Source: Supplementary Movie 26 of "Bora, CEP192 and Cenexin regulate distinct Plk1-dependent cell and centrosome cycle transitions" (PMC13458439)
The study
The authors deplete the kinase Plk1, its proposed activators (Bora, Cep192, Cenexin) or Aurora A in human hTERT-RPE1 cells and examine the cell and centrosome cycles.

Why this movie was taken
It belongs to a live-imaging series used to time S and G2 phases. By its place in the series it is most likely Plk1 siRNA, filmed for G2 phase; its own description was not available, so the treatment is not certain. Cells carry endogenously tagged mRuby-PCNA, and SiR-tubulin (microtubules) and SPY505-DNA (DNA) were added. The colour key is not given; red is probably PCNA, green microtubules and blue DNA. PCNA is used to stage cells: diffuse and low in G1, punctate in S, more uniform and brighter in G2, off the chromatin in mitosis. Single panel, wide field, one image every 10 min; the printed clock runs from 00:00 to 18:00 (h:min). Scale bar 5 µm.

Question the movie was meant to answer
How do cells with this treatment behave in G2, and how long do they spend there?

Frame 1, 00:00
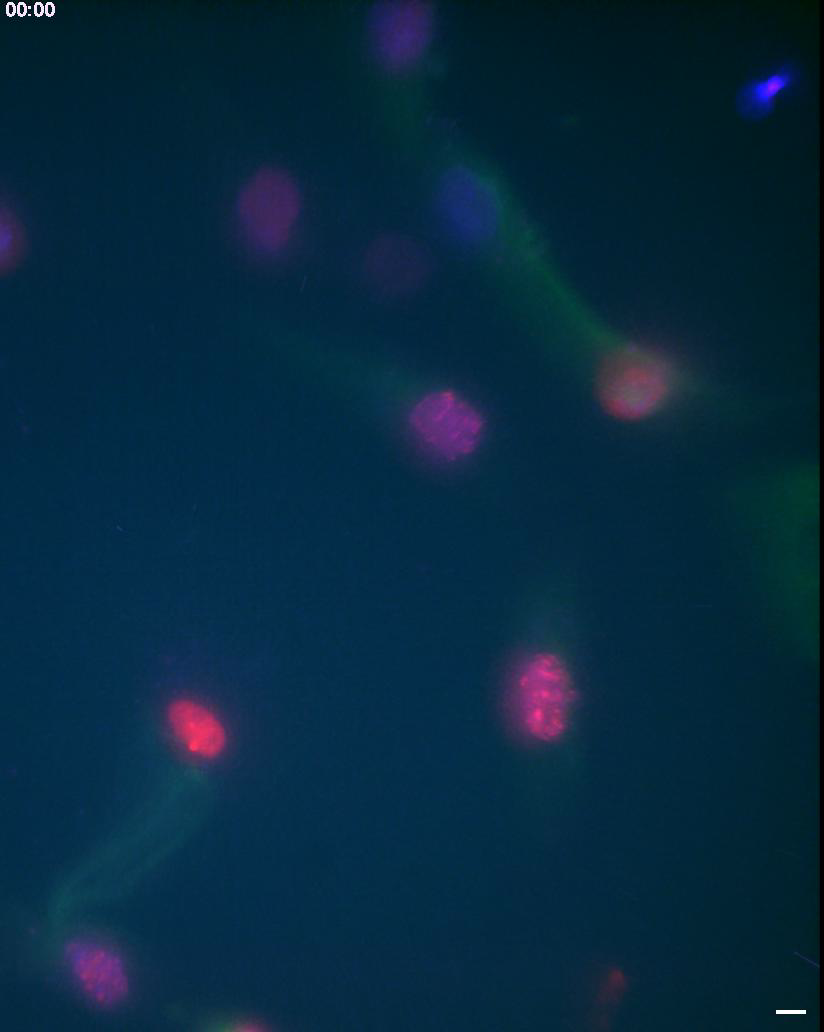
These are human RPE1 epithelial cells, and the endogenously tagged PCNA acts as a clock inside each nucleus. PCNA is the sliding clamp that holds polymerases on DNA, so it gathers at replication sites during S phase and disperses when copying ends. In G2, cyclin B–Cdk1 activity normally builds up until the cell enters mitosis. Plk1, which in other work is activated by Aurora A with Bora, promotes this by activating Cdc25 and promoting Wee1 destruction, and it also matures the centrosomes that will build the spindle. If Plk1 is depleted here, as seems likely, the test is how long cells wait between losing PCNA foci and entering mitosis.

The population is unsynchronised. The central nucleus carries many fine PCNA foci, so it is replicating; a nucleus below it has coarser, brighter foci, probably later in S. A neighbour toward the lower left has strong, more even PCNA with a few bright spots, fitting late S or early G2. The faint, smooth nuclei above have no visible foci, so they could be in G1, G2 or quiescence; brightness cannot separate these in out-of-focus nuclei. A rounded, PCNA-rich nucleus near the right edge has a small tubulin focus over it, probably its centrosome. Microtubules run along extended interphase cell bodies, and no spindle is evident. One small, intensely DNA-stained body is probably a dying cell, although condensed mitotic chromatin cannot be excluded.

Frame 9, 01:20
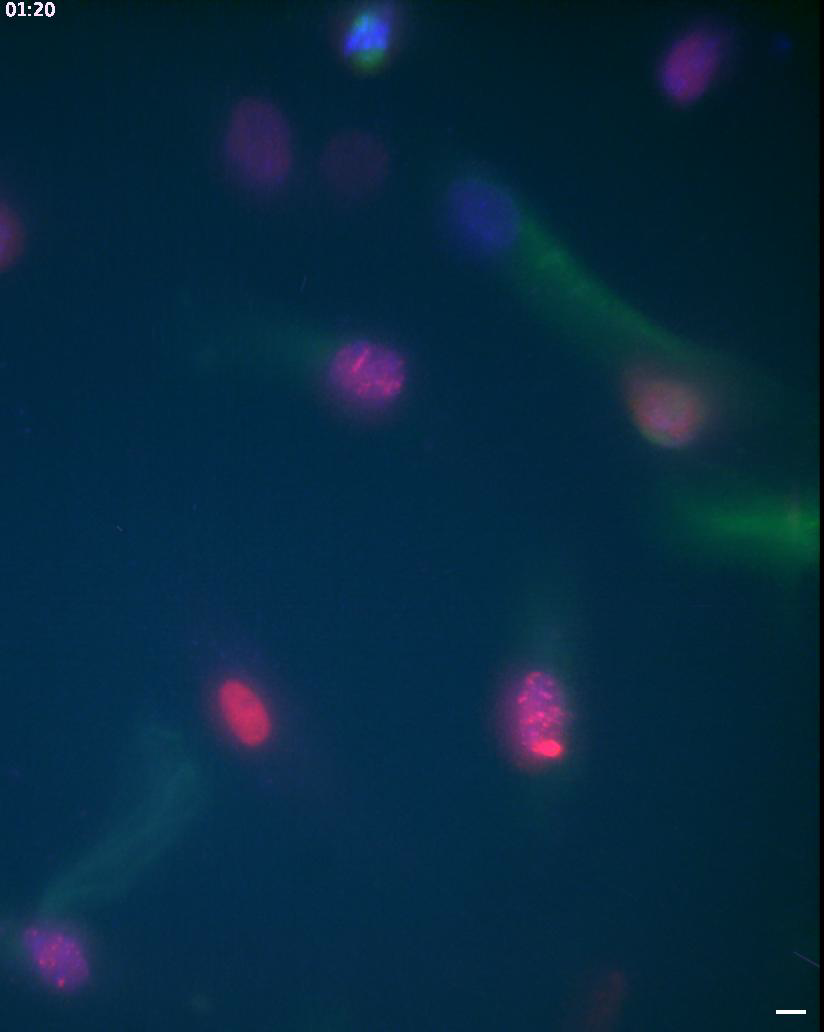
The lower-left cell finishes replication and starts its G2 clock: its last PCNA spots fade at 00:10 and are gone by about 00:20, and the clamp stays bright and even through 01:20. Its DNA stain is weak, so PCNA staying nuclear is the better sign that it has not entered mitosis. The lower-right cell advances through late S. Its PCNA concentrates in one large patch at the nuclear edge, as when a block of late-replicating heterochromatin is copied, possibly the inactive X in these female-derived cells. The central nucleus is earlier, its fine foci coarsening into larger spots and a short bar.

Meanwhile the top cell enters mitosis. Between 00:10 and 00:20 its nuclear PCNA falls and its DNA becomes compact and clumped around a bright tubulin focus, as when the envelope opens and chromosomes gather on new spindle microtubules. By 01:10–01:20 tubulin forms two concentrations only about 5 µm apart, with DNA between them; that is short for a metaphase spindle, though tilt could foreshorten it. No chromosomes have separated after an hour, about twice the usual RPE1 mitosis [PMC6423720]. Plk1 loss is known to block centrosome separation, but this delay alone does not prove arrest.

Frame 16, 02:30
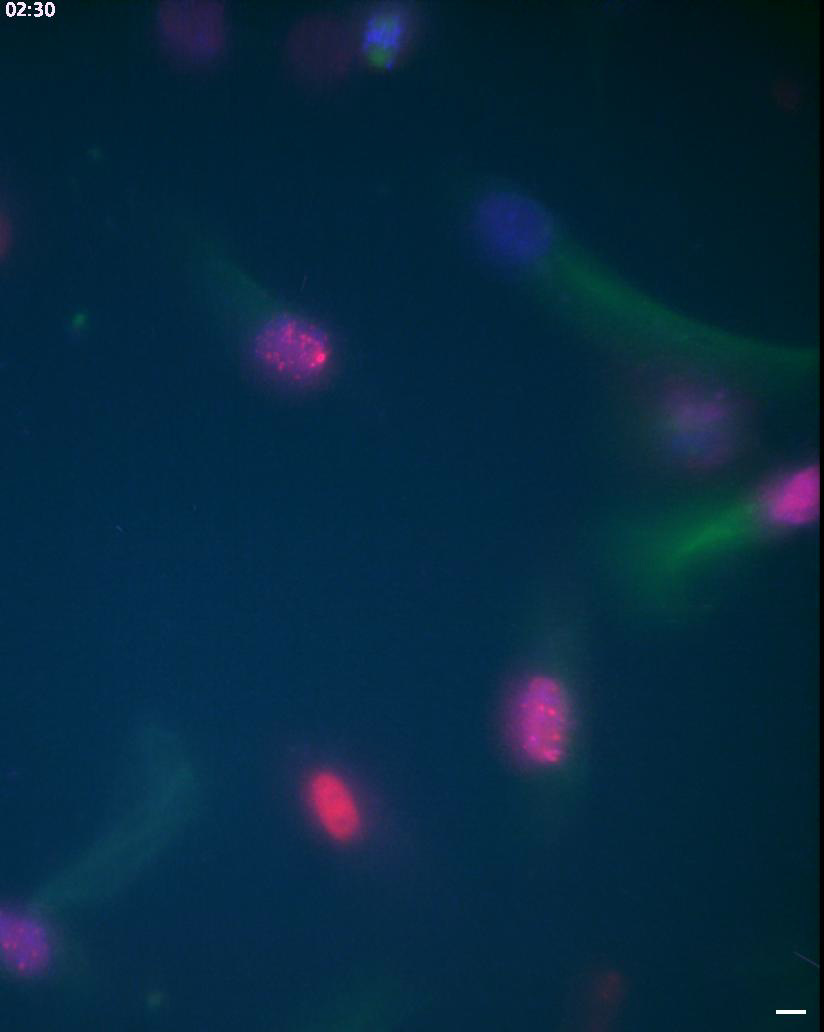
The G2 cell near the bottom remains in interphase about two hours after losing its PCNA foci. Its clamp stays bright and nuclear, and the nucleus travels steadily as the cell migrates. Unperturbed RPE1 cells spend about four hours in G2 on average [PMC6423720], so this wait does not yet show a delay. The lower-right cell is finishing S phase: the large patch at its nuclear edge shrinks to small spots while PCNA between them evens out. The central cell follows, losing its bar and gathering PCNA into a bright spot at the nuclear edge.

The top cell is still in mitosis two hours after condensing, long enough to suggest a spindle-checkpoint arrest. Its two tubulin concentrations last until about 01:40; then one dominates with the chromosomes displaced to one side, and a weaker second returns by 02:20. A short, unstable spindle is what Plk1 loss would predict, although tilting could look similar.

The rounded cell near the right edge changes its nuclear shape. Tubulin bundles crease the nucleus around 01:30–01:50, and by 02:30 its PCNA and DNA spread into a wider, patchy body. Microtubules may be deforming it, or the cell may be flattening after a failed division; focus also softens.

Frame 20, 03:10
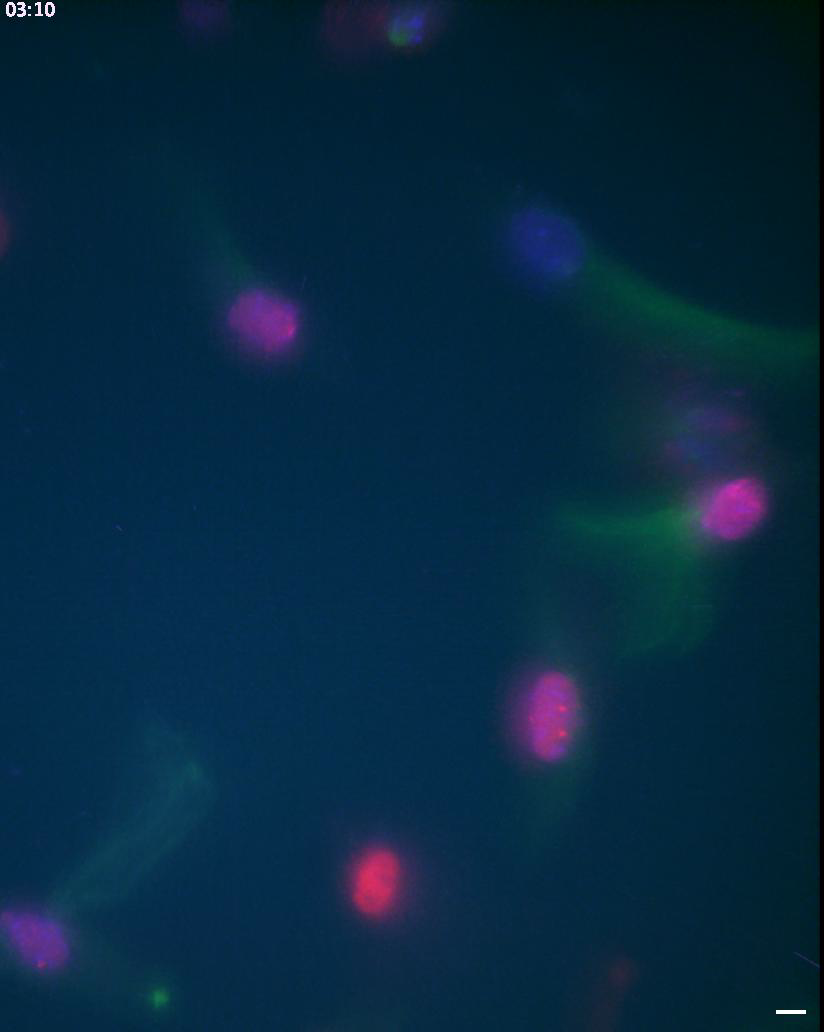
The central cell is now finishing S phase and has nearly caught up with its lower-right neighbour. Its many PCNA foci thin out until one spot at the nuclear edge dominates at 03:00, and by 03:10 only a faint trace remains in an otherwise even nucleus. The last replication sites probably completed and unloaded their clamps within about 40 minutes, though slight defocus could hide small foci.

The lower-right cell ends more slowly. Its heterochromatic patch fades, but two foci persist, so a few domains are probably still being copied and its G2 clock has not clearly started. The cell at the lower-left edge is also down to about one clear spot.

The first G2 cell keeps migrating with bright nuclear PCNA, now over two and a half hours after losing its foci, which is still not evidence of delay. The top cell remains in mitosis nearly three hours after condensing: its chromosomes lie as clumps to one side of a single tubulin focus, with no anaphase. That suits a one-sided or collapsed spindle held by the checkpoint, although the view could be along its axis. The large nucleus near the right edge now shows separate PCNA- and DNA-bearing patches, so it may be multilobed.

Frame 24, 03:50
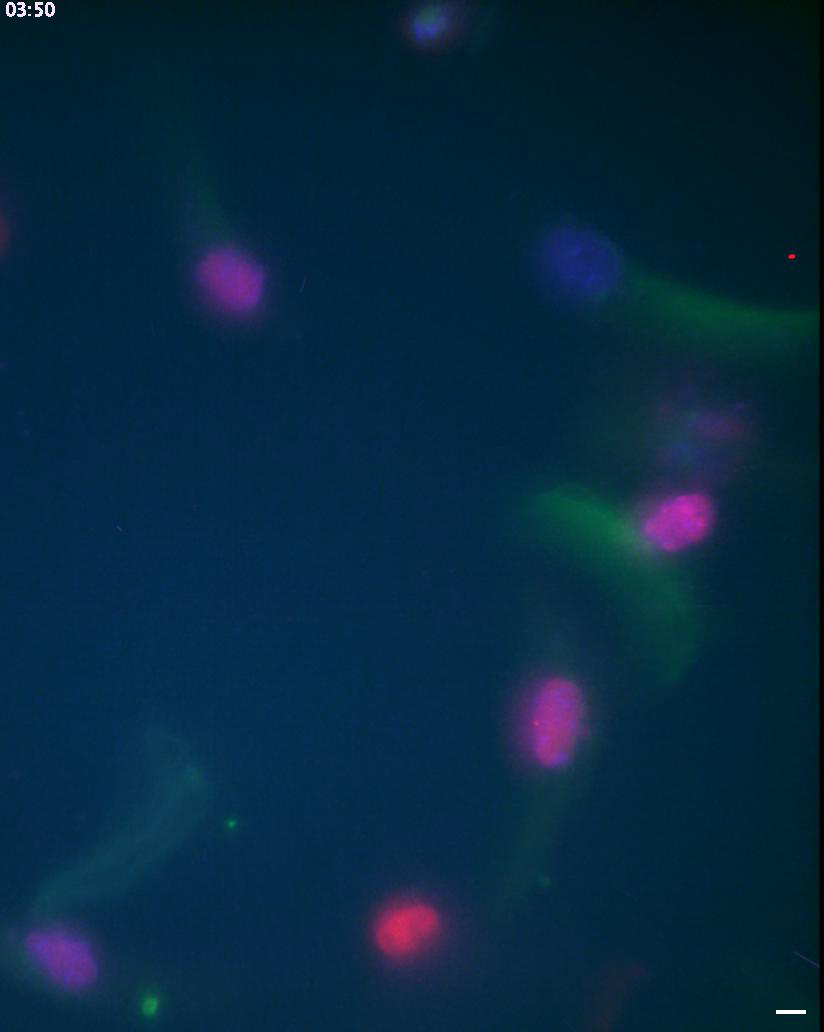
Three cells have now probably ended S phase almost together. The lower-right cell loses its two persistent PCNA foci between 03:10 and 03:30, consistent with its last late-replicating domains being copied and the clamps unloaded. A tiny spot at the opposite nuclear edge at 03:50 makes its G2 start, at about 03:30, provisional. The lower-left cell loses its single focus by 03:20, and the cell whose edge focus was fading at 03:10 stays even. Their G2 clocks can be started near 03:20, give or take one frame and focus drift.

The cell near the right side keeps several edge puncta, so it is probably still in S phase. Its nucleus travels toward its broad fan of microtubules, consistent with forward migration during replication.

The first G2 cell migrates with bright, uncondensed nuclear contents more than three hours after losing its foci, which remains compatible with normal G2. The top cell's DNA stays compact without visible anaphase; that is too long for normal mitosis, leaving arrest or death.

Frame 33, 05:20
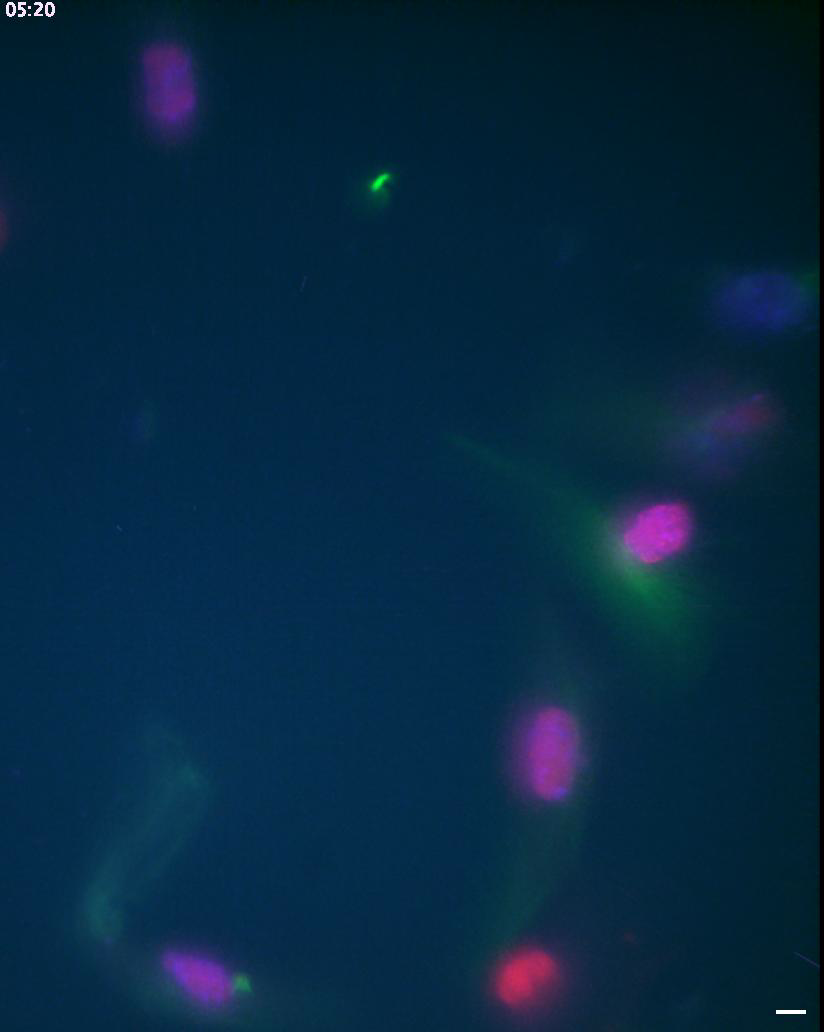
The cells that have finished replication stay in G2, and none is seen entering mitosis. The first G2 cell, near the bottom, keeps migrating with strong nuclear PCNA nearly five hours after losing its foci. RPE1 cells average about four hours in G2 but vary widely [PMC6423720], so a delay is becoming plausible but not shown. Cyclin B–Cdk1 activity probably remains below the mitotic threshold.

The central-lower cell holds its tiny edge focus until about 04:20 and loses it by 04:40, so its G2 clock starts then. The right-hand cell's puncta fade, leaving bright, finely mottled PCNA. That could mean replication is ending, but many small early-S sites would also blur into this pattern, so I would not start its G2 clock. Its broad microtubule fan narrows into a tapered process, consistent with a change in cell polarity.

The low-PCNA cell moves its nucleus along its microtubule-rich extension, probably in G1 or quiescence. The top cell leaves the field by about 04:20 after nearly four hours in mitosis without visible anaphase, so how its arrest ends is unknown.

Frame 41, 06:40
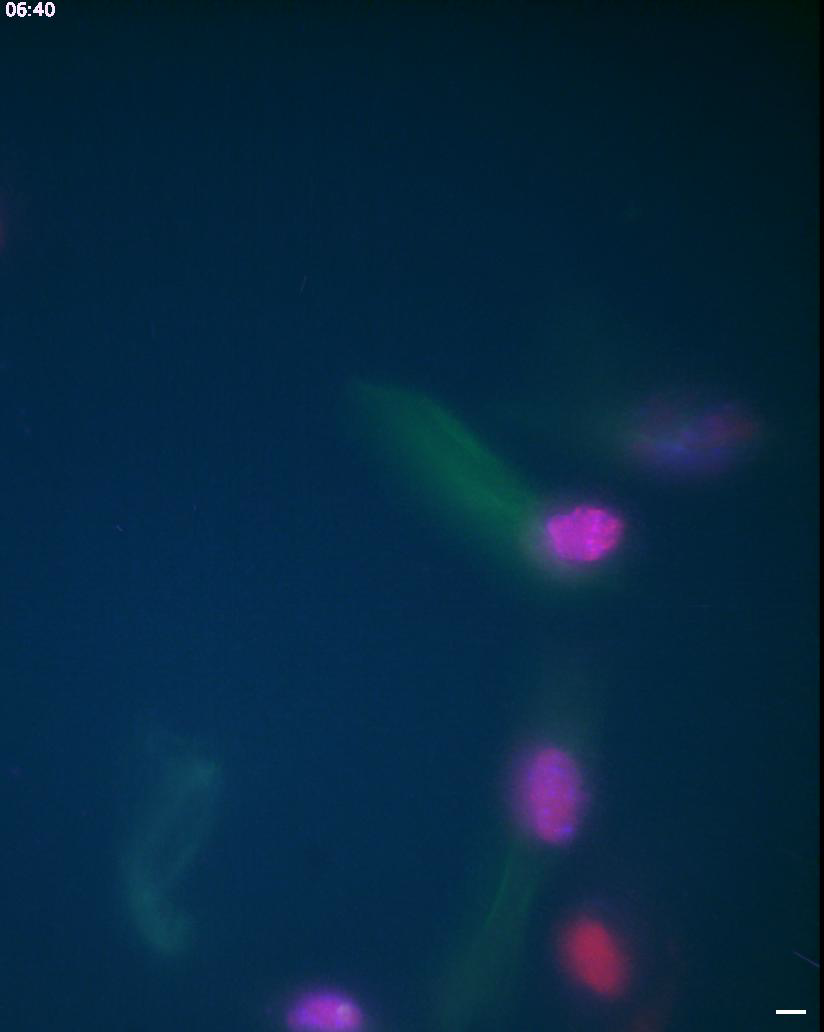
The cells remain in interphase, and their microtubules serve migration rather than spindle building. The first G2 cell, near the bottom, stays strongly PCNA-positive about six hours after losing its foci. Its nucleus becomes elongated as it moves, with no chromatin condensation or release of the clamp from the nucleus. A long G2 is increasingly plausible, as slow Cdk1 activation after Plk1 loss would predict, but without an untreated comparison one cell cannot establish it.

The right-hand cell reverses its polarity. It withdraws its lower microtubule fan by about 06:10, extends a broad array on the opposite side, and its nucleus follows. That nucleus becomes lobed and stays mottled, so its S-to-G2 transition is uncertain; PCNA still overlaps DNA, arguing against mitosis.

The central-lower cell remains uncondensed about two hours after its last focus. The upper-left cell and the low-PCNA cell leave the field before dividing, so neither gives a complete G2 duration.

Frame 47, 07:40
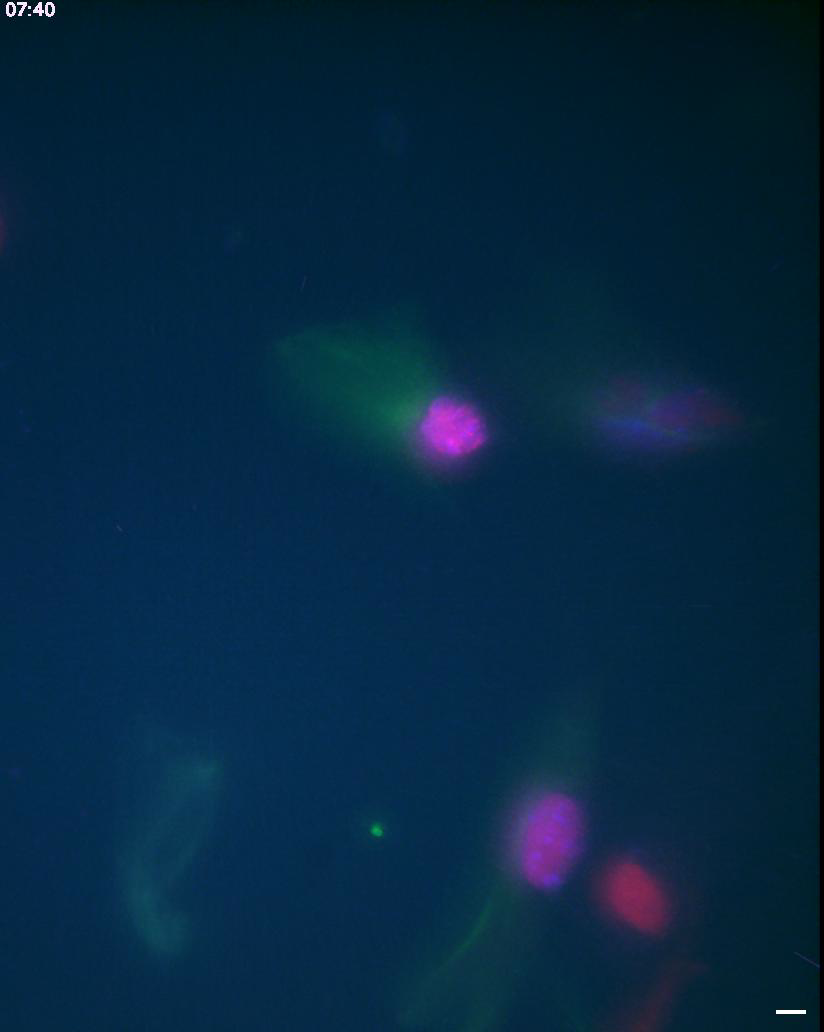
The remaining in-field cells spend this hour migrating, and none enters mitosis. The lobed cell follows the front it built after reversing: its nucleus advances nearly 30 µm toward the microtubule array, faster than the leading edge, so the cell shortens. A thin trailing fibre, seen around 07:10 and faintly at 07:30, is gone by 07:40, consistent with tail retraction. Its nucleus becomes rounder but stays lobed, perhaps through cytoskeletal force or an earlier division defect. PCNA still overlaps the DNA, arguing that the envelope is intact and this is not mitotic condensation.

The strongly PCNA-positive cell near the bottom, which I take to be the first G2 cell, is now about seven hours past its last foci without condensing. That strengthens the case for slow Cdk1 activation, though quiescence after replication would look the same. The central-lower cell is about three hours into G2, still unremarkable. Another cell migrates out through the lower edge by about 07:10, undivided while visible.

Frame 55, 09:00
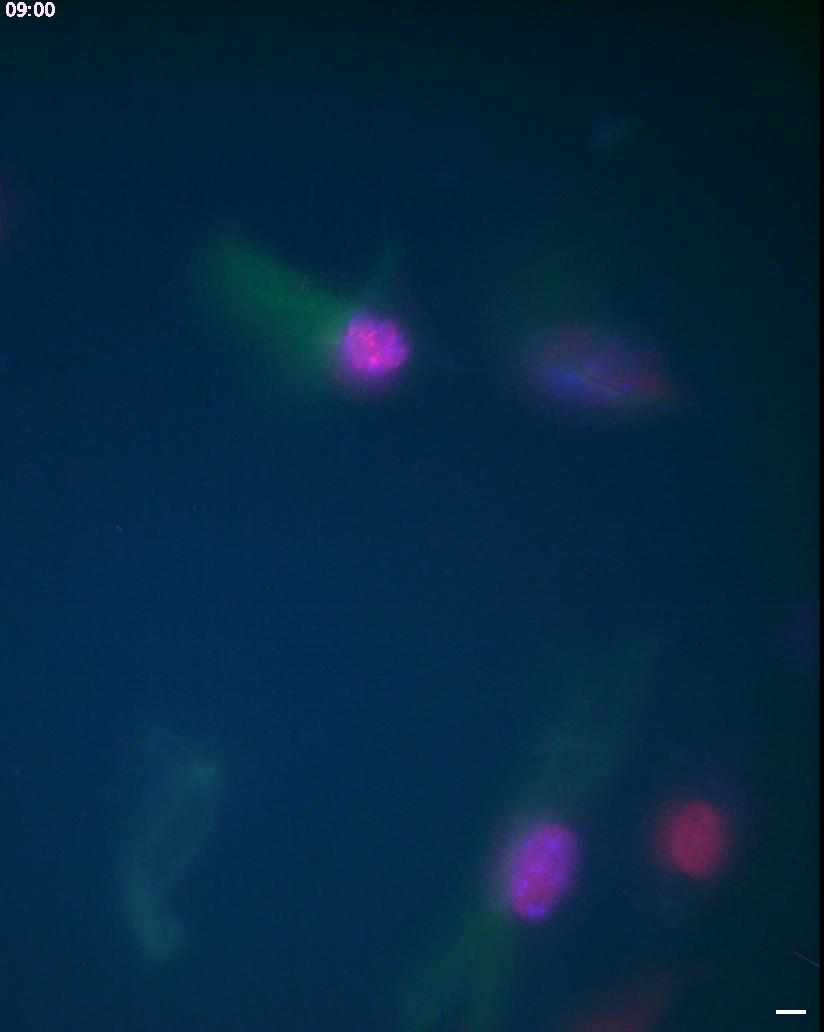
The lobed cell is probably in S phase: between 07:50 and 09:00 its PCNA resolves from a fine mottle into several persistent bright foci against more DNA-rich nucleoplasm. Clamps gathered at larger, later replication sites would give this progression; clamps at DNA-repair sites or altered focus could too. Its G2 clock has therefore not started. Its nucleus follows the leading microtubule array, which narrows from a fan into a process, while a thin side branch persists.

The first G2 cell, near the bottom, remains undivided more than eight hours after losing its foci, about twice the average RPE1 G2. Its nucleus rounds as it moves away from its neighbour and its PCNA dims, but the clamp stays nuclear and no condensation follows, so this is not mitotic entry. The long wait fits slow Cdk1 activation or withdrawal into quiescence. The central-lower neighbour, over four hours into G2, extends microtubules along a second long process, remaining in interphase.

